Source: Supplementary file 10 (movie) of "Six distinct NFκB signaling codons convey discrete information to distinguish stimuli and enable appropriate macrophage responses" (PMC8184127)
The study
The authors made a mouse line in which the NFκB subunit RelA is tagged at its own locus with the yellow fluorescent protein mVenus. They film macrophages grown from its bone marrow and measure nuclear NFκB in single cells after different immune stimuli.

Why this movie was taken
The file has no descriptive caption; from its labels it appears to illustrate the basic comparison of two stimuli. Left panel (blue): 10 ng/mL TNF, a host cytokine. Right panel (red): 10 ng/mL LPS, a bacterial product. Both colours are presumably false colour for mVenus-RelA. In each panel two tracked cells are outlined, with a circle apparently marking the nucleus, and lines lead to an inset plotting their nuclear NFκB over time. The paper images by epifluorescence every 5 min and injects stimulus after imaging starts; the exact frame is not given. The printed clock runs from 00:00 to 10:00, read as hours:minutes. No scale bar is visible.

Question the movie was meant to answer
How does RelA location in individual macrophages change over time under each stimulus, and does it differ between stimuli or between cells?

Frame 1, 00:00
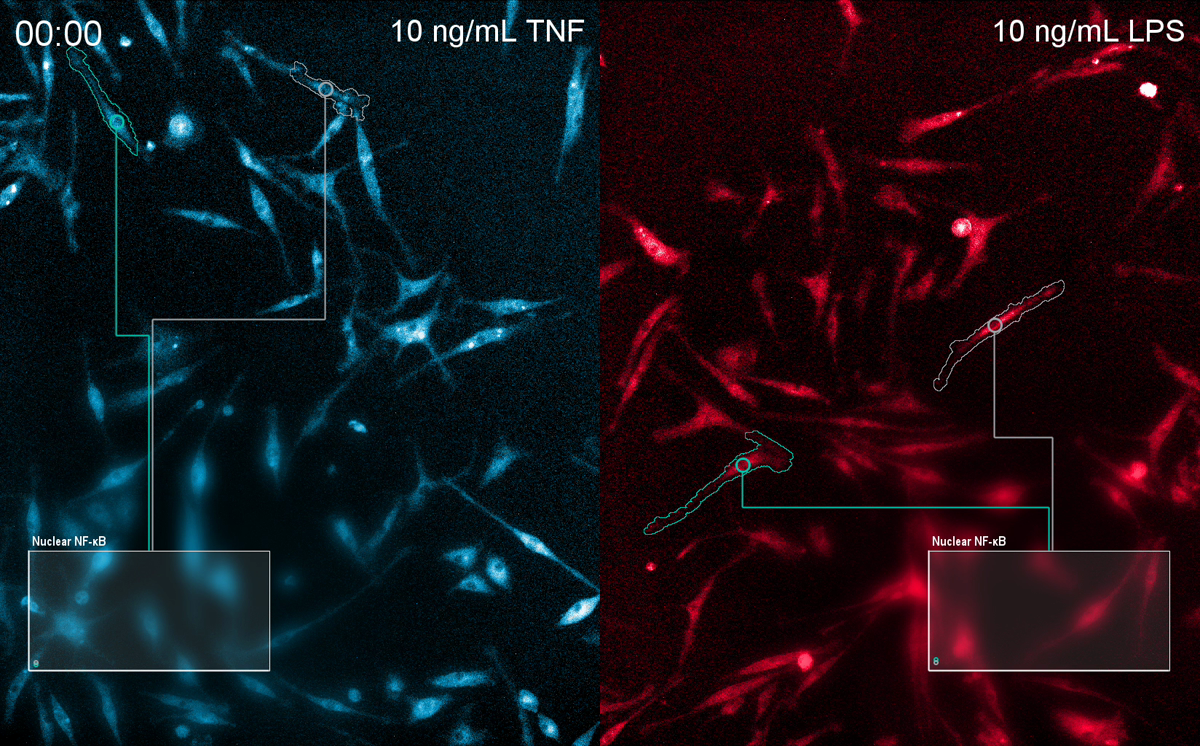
These bone-marrow-derived macrophages carry NFκB as a latent factor: RelA, usually paired with p50, is held mostly in the cytoplasm by IκB proteins. From other work, TNF acts through TNFR1, and LPS through TLR4 with the adaptors MyD88 and TRIF. Both routes activate the kinase IKK, which marks IκBα for destruction and frees RelA to enter the nucleus within tens of minutes. RelA then induces its own inhibitors, IκBα and A20. Resynthesised IκBα carries RelA back out, so nuclear RelA can pulse or oscillate, whereas longer IKK activity can keep it nuclear. Because mVenus sits on endogenous RelA, its movement between compartments reports this circuit cell by cell, and the experiment asks whether a host cytokine and a bacterial product drive it differently.

The macrophages now look close to rest. In both dishes, mVenus-RelA fills the elongated cell bodies and thin processes, and most cells show no sharply brighter nucleus; in the tracked TNF cells the circled nuclei are no brighter than the surrounding cytoplasm. Both plots start near their floor. Brighter cell centres probably reflect thickness in widefield imaging, and the few bright round cells may be loosely attached or dying. Cells already differ in overall brightness, perhaps through different RelA levels.

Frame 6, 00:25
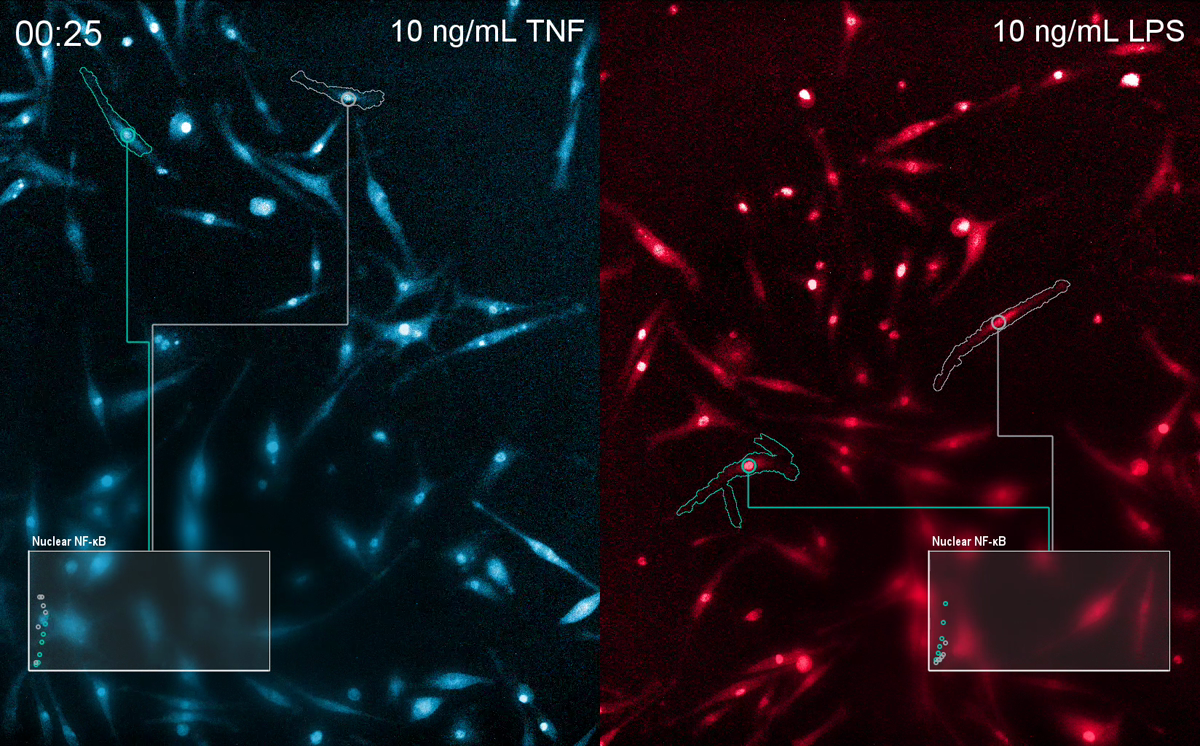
RelA is now moving into macrophage nuclei in both dishes, as expected if IKK has triggered IκBα loss and exposed RelA's nuclear-import signal. mVenus-RelA gathers into compact nuclear spots while many cell bodies and processes dim, so this is largely relocation of existing protein; 25 minutes is too short for much new RelA.

Under TNF, one tracked nucleus fills within about 10 minutes, holds for about 5 minutes, then loses about a fifth of its plotted peak by 00:25 and visibly dims, probably the first sign of export. Its neighbour climbs steadily and is still rising. Under LPS, one tracked cell starts slowly and then accelerates, while the other has barely responded. The slower LPS start may reflect receptor loading and Myddosome assembly before IKK activation, but two cells per dish and an unknown injection time limit that comparison. Differences within a dish probably reflect unequal receptor, adaptor or IκB levels. Some new bright round bodies under LPS may be rounded or loose cells rather than responding nuclei.

One elongated TNF macrophage rounds up by 00:10 and is lengthening as a ball by 00:25, so its brightening is probably mitotic rounding rather than an NFκB response.

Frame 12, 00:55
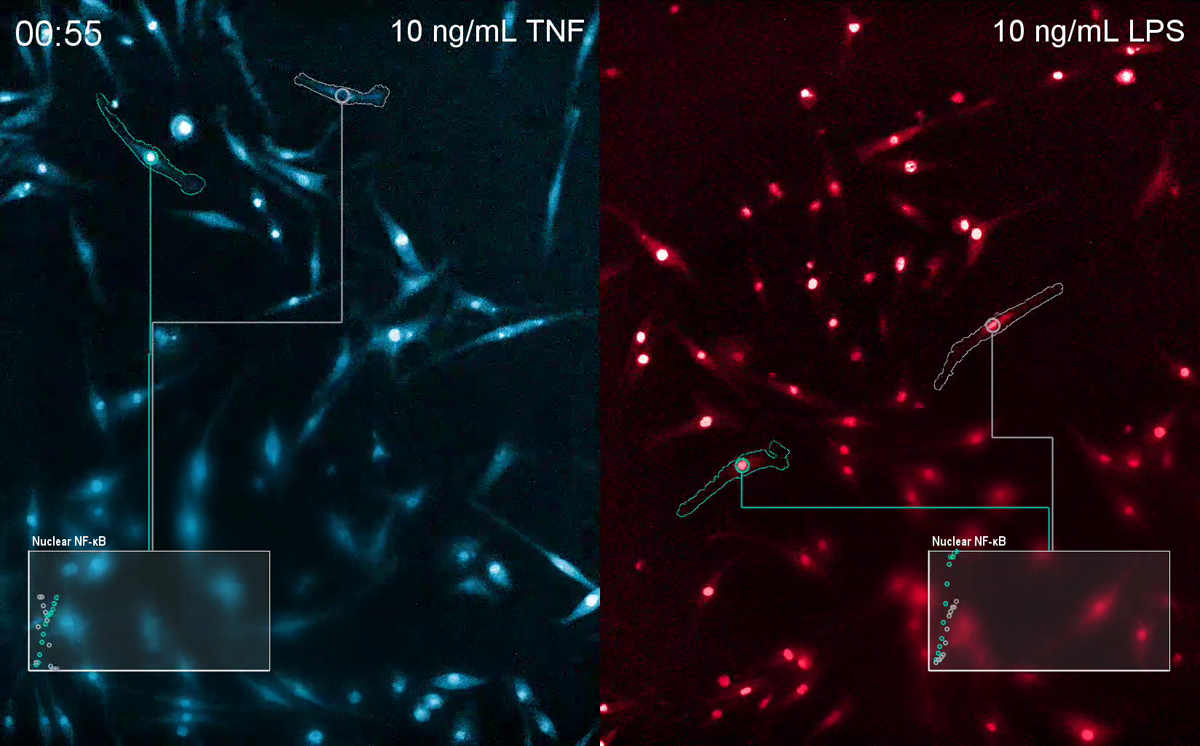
The two stimuli are starting to diverge. Under TNF, one tracked macrophage has already ended its first pulse: nuclear RelA fell from its plateau to the floor by about 00:40 and stayed there, and the nucleus is now no brighter than the cytoplasm. This probably reflects resynthesised IκBα stripping RelA from DNA and exporting it while IKK activity wanes. Its tracked neighbour is still filling, and untracked cells also lose or gain nuclear RelA out of step, so the cells are not synchronised.

Under LPS, both tracked nuclei keep accumulating RelA. One reaches the top of its plot, and the late responder is now rising clearly. Across the dish, compact bright nuclei stand out from dimmed cell bodies, suggesting IKK is still outpacing IκBα feedback.

The TNF macrophage that had rounded up divides at about 00:30. Its two daughters separate and their signal becomes compact, probably as RelA enters the reformed nuclei. A second TNF cell rounds up and splits at about 00:50.

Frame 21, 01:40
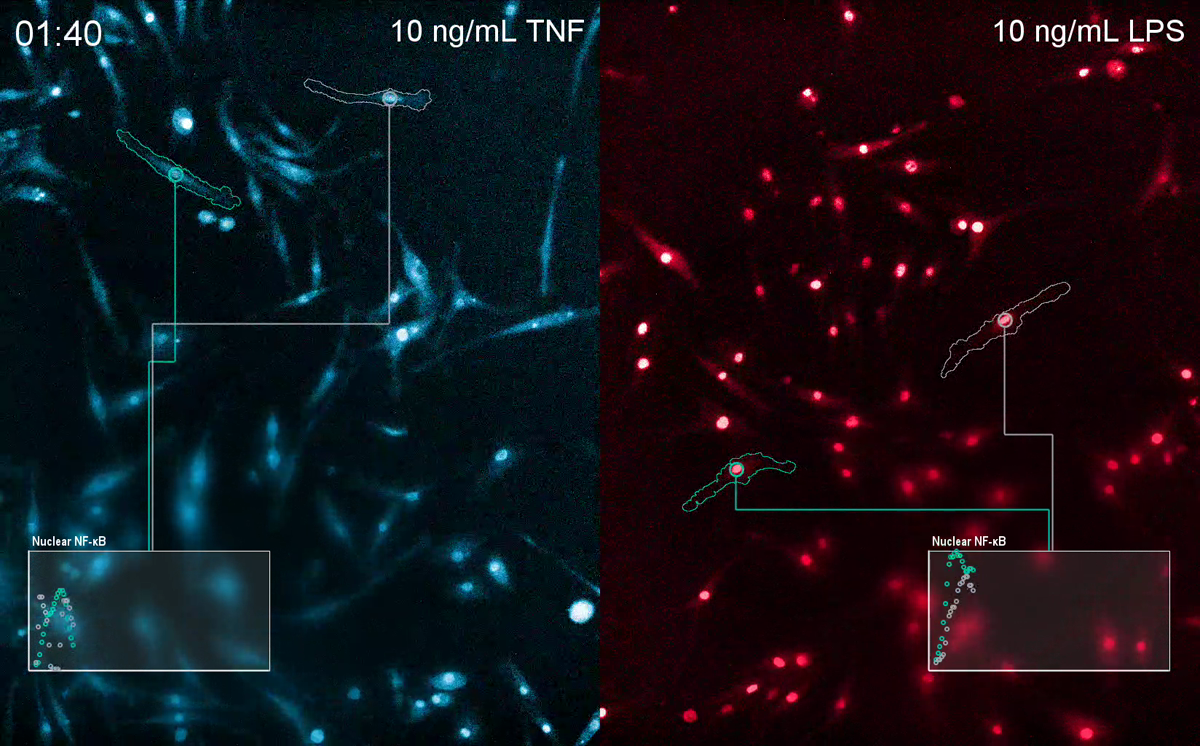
Under TNF, the NFκB circuit is now visibly oscillating. The tracked macrophage that had emptied its nucleus refills it from about 01:05, and its second pulse peaks about an hour after the first, then starts to ebb. Its neighbour ends its long, late first pulse: nuclear RelA peaks at about 01:05 to 01:10, starts to fall by 01:20 and is down to about a third of its peak by 01:40. Re-entry implies that IKK is still active enough to destroy newly made IκBα; the fall fits IκBα regaining the upper hand. The cells pulse out of phase, so the dish's average would hide this.

Under LPS, the early responder eases off its plateau while the late one catches up, then slips slightly. Both stay well above baseline, and compact nuclei persist across the dish. Feedback is probably trimming nuclear RelA without clearing it, because TLR4 signalling keeps IKK active.

Two more TNF-treated macrophages round up and divide, so their brightening reflects mitotic shape, not an NFκB pulse.

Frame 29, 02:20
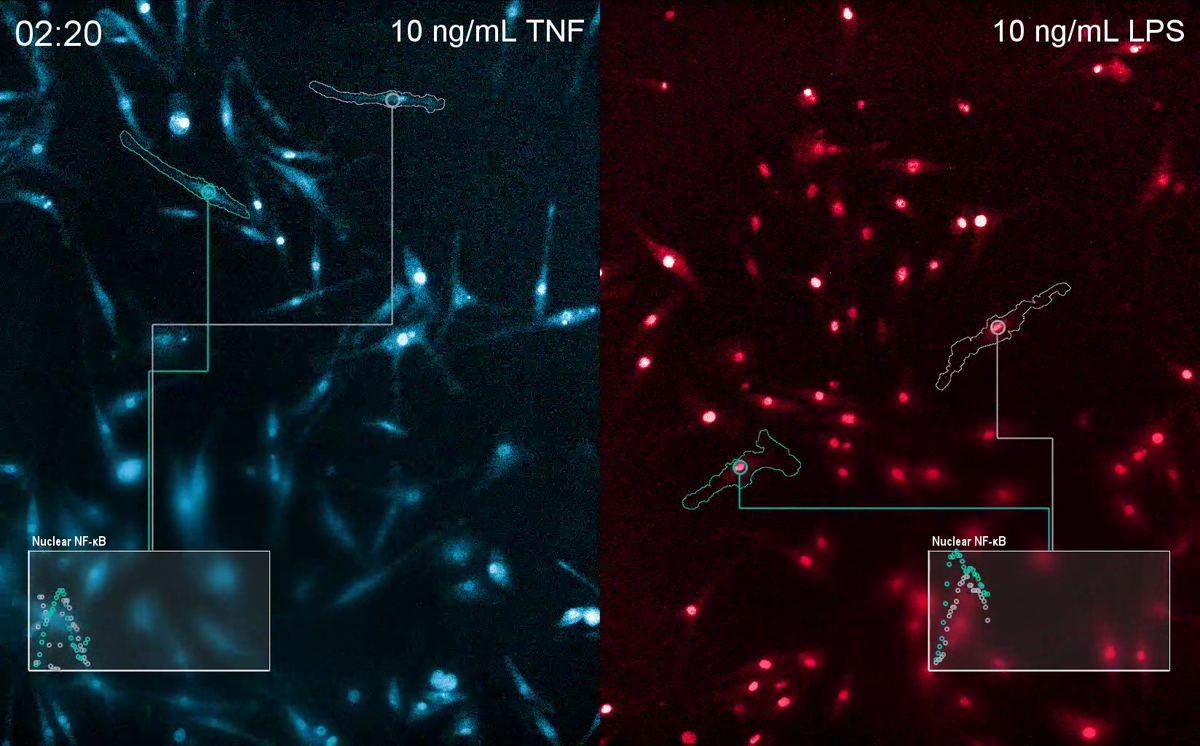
Under TNF, negative feedback has had the upper hand in both tracked macrophages. One completes its second pulse and lies near the floor at 02:20. The other finishes emptying after its long first pulse by about 02:00, then its trace turns up to about a quarter of plot height by 02:20, although its nucleus still barely outshines the cytoplasm. IκBα is probably exporting RelA while A20 dampens IKK, and in the second cell the balance is already tipping back toward import. Untracked TNF cells keep different timing: a few elongated macrophages have sharp nuclear RelA while the tracked pair lack it.

Under LPS, nuclear RelA is now clearly declining, which goes beyond the slight trimming I described at 01:40. The early responder has lost roughly a third of its peak and the late one about half, yet both remain above their starting levels and compact bright nuclei persist across the dish. Export has probably overtaken import, with residual TLR4 signalling preventing full clearance. That signalling probably runs mainly through MyD88, since LPS-treated macrophage lines lacking TRIF show unaltered NFκB dynamics (PMC5431130).

The daughters beside one tracked TNF cell flatten and spread, and two more rounded cells divide.

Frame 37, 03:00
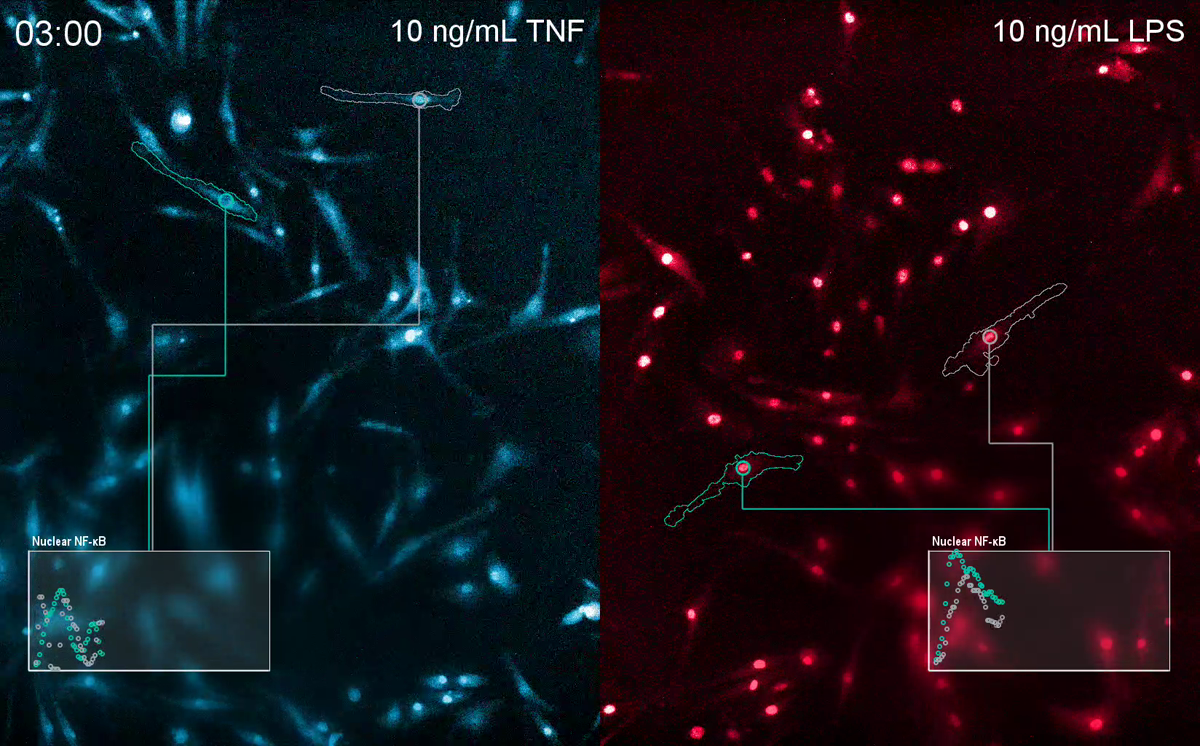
Under TNF, the feedback loop resets and fires again. The tracked macrophage with the long first pulse sends RelA back into its nucleus, which stands out sharply around 02:40 to 02:45, then blends into the cytoplasm again by 03:00. This second pulse is smaller and much shorter, probably because A20 and pre-existing IκBα mRNA now limit how long IKK can win. Its neighbour also climbs off the floor into a third, partial pulse that has not clearly ended. Several untracked nuclei near them dim meanwhile, so timing remains cell-specific.

Under LPS, the decline slows into an intermediate level instead of reaching the floor: the early responder eases to a little over half its peak, and the late one levels near half. Import and export are probably close to balance under continuing IKK activity. Compact nuclei persist, though some cell bodies become more visible, consistent with partial RelA return to the cytoplasm.

A group of four TNF cells now shows four compact nuclei: the two daughters of the cell that divided at about 02:20, flattening beside the pair left by the division at about 00:50.

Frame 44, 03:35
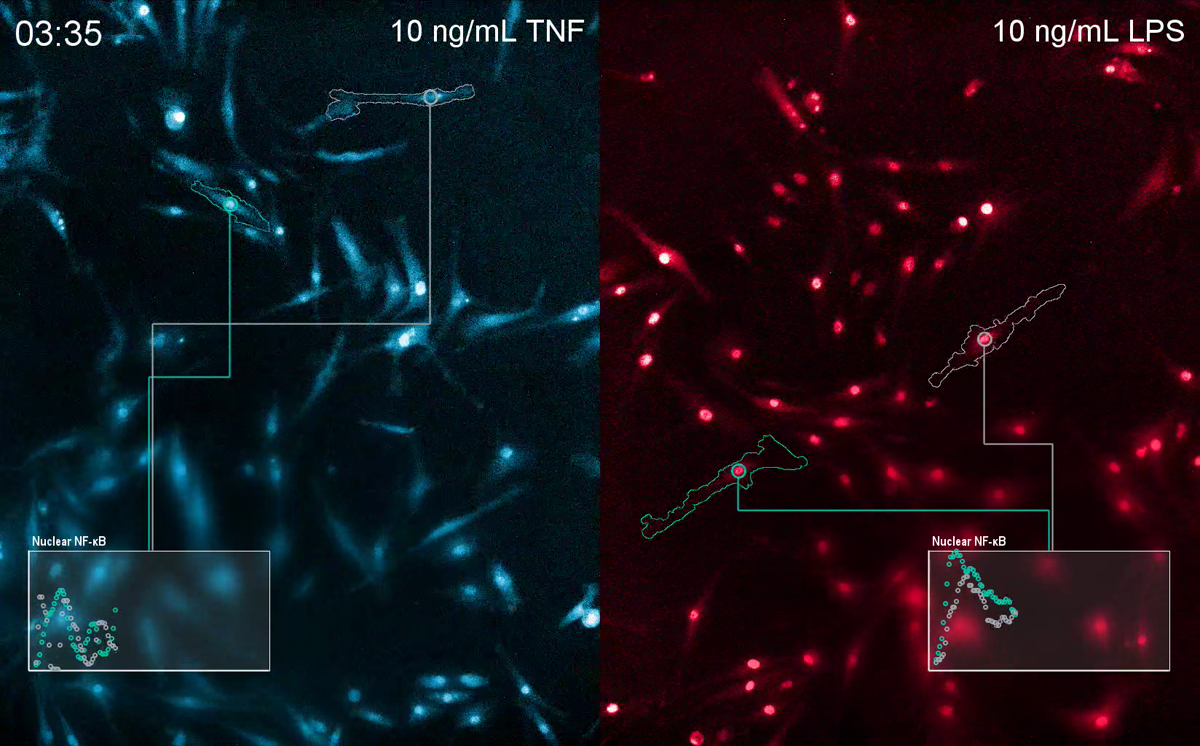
Under TNF, the two tracked macrophages are now moving RelA in opposite directions. The cell with the long first pulse starts a third one: its nucleus, level with the cytoplasm at 03:00, becomes a sharp bright spot by 03:35, about 50 minutes after its previous peak, and its trace is still climbing steeply. Its neighbour's partial third pulse has ebbed. Side by side in the nearby cluster, one untracked nucleus dims while the next brightens from about 03:25. Cells sharing the same medium can thus be in opposite phases, so timing is probably set by each cell's own IκBα cycle. Repeated re-entry implies IKK remains partly active.

Under LPS, the tracked cells converge near half the plot's height: the early responder drifts down slightly, and the late one recovers modestly from its trough. This supports an import-export balance, though a shallow second rise cannot be excluded. Compact nuclei persist across the dish, without full clearance in either tracked cell.

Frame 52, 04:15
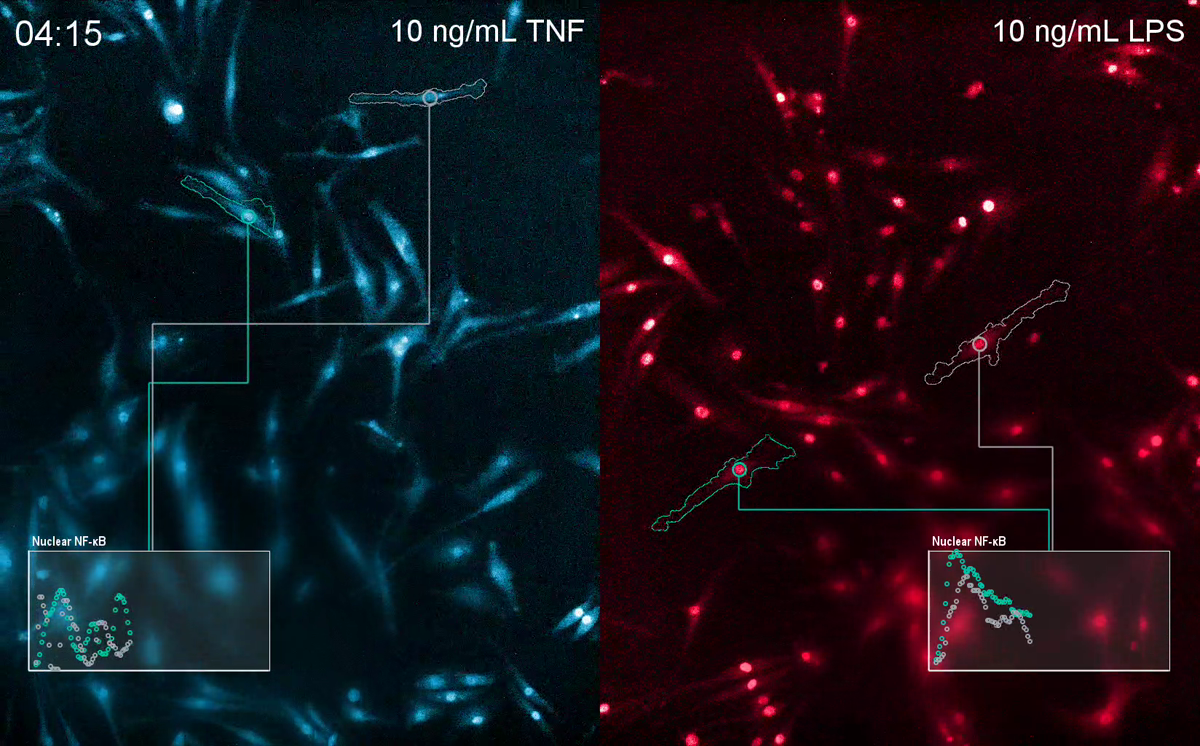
Under TNF, the feedback loop completes another peak. The tracked macrophage with the long first pulse peaks at about 03:45 to 03:55, then empties steeply: by 04:15 its trace is at about half the peak and its nucleus stands out only weakly. This third peak nearly matches the first, so the smaller second pulse I linked to A20 was not the start of steady damping; pulse height probably varies with how much IκBα remains when IKK next prevails. Two nearby untracked nuclei also brighten and then lose RelA by about 04:10, while their elongated cell bodies remain visible. The other tracked cell is at a low point when these nuclei peak and is only starting a slow rise by 04:15, so any local alignment is incomplete and may be chance.

Under LPS, the two tracked cells separate again. The late responder's modest recovery ends, and its nuclear RelA drops to about a quarter of the plot's height; the early one slips only slightly below half. My import-export balance was therefore temporary in the late responder, perhaps because its IKK activity is weaker. Many untracked nuclei remain bright, showing that RelA retention varies between cells.

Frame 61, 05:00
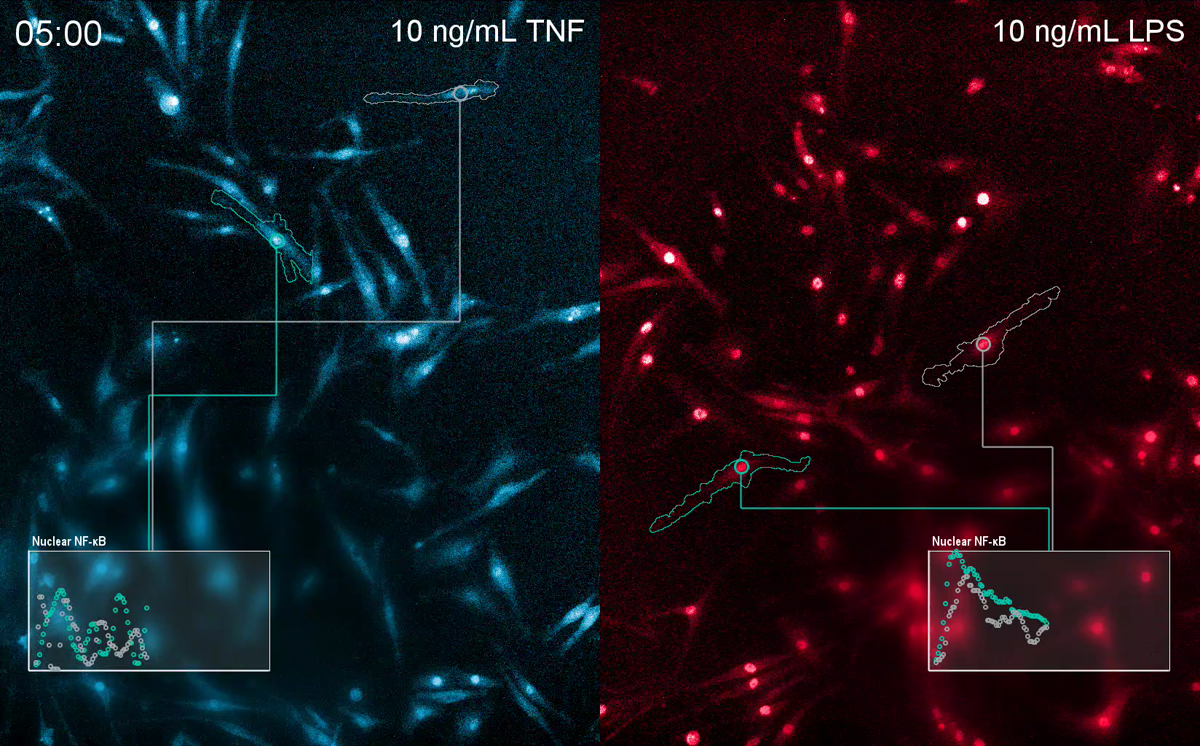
Under TNF, the NFκB loop rearms once more. The tracked macrophage with the long first pulse finishes emptying its nucleus, stays low until about 04:50, then refills within roughly 10 minutes: its nucleus is a sharp spot by 05:00 and its trace has jumped to about half height. This fourth entry comes about 70 minutes after the third peak, so a roughly hourly rhythm persists, probably because IKK is still active enough to degrade the IκBα made after each pulse. The cell also moves and remodels its leading end meanwhile, so oscillation does not require a stationary cell. Its neighbour makes only a low rise and falls back, keeping its own timing.

Under LPS, the late responder bottoms out near 04:30 and then recovers, meeting the slowly declining early responder at about 40% of plot height. This recovery weakens my suggestion of weaker IKK activity in that cell; shallow IκBα-driven cycling on a retained nuclear pool fits better. Many untracked nuclei remain bright.

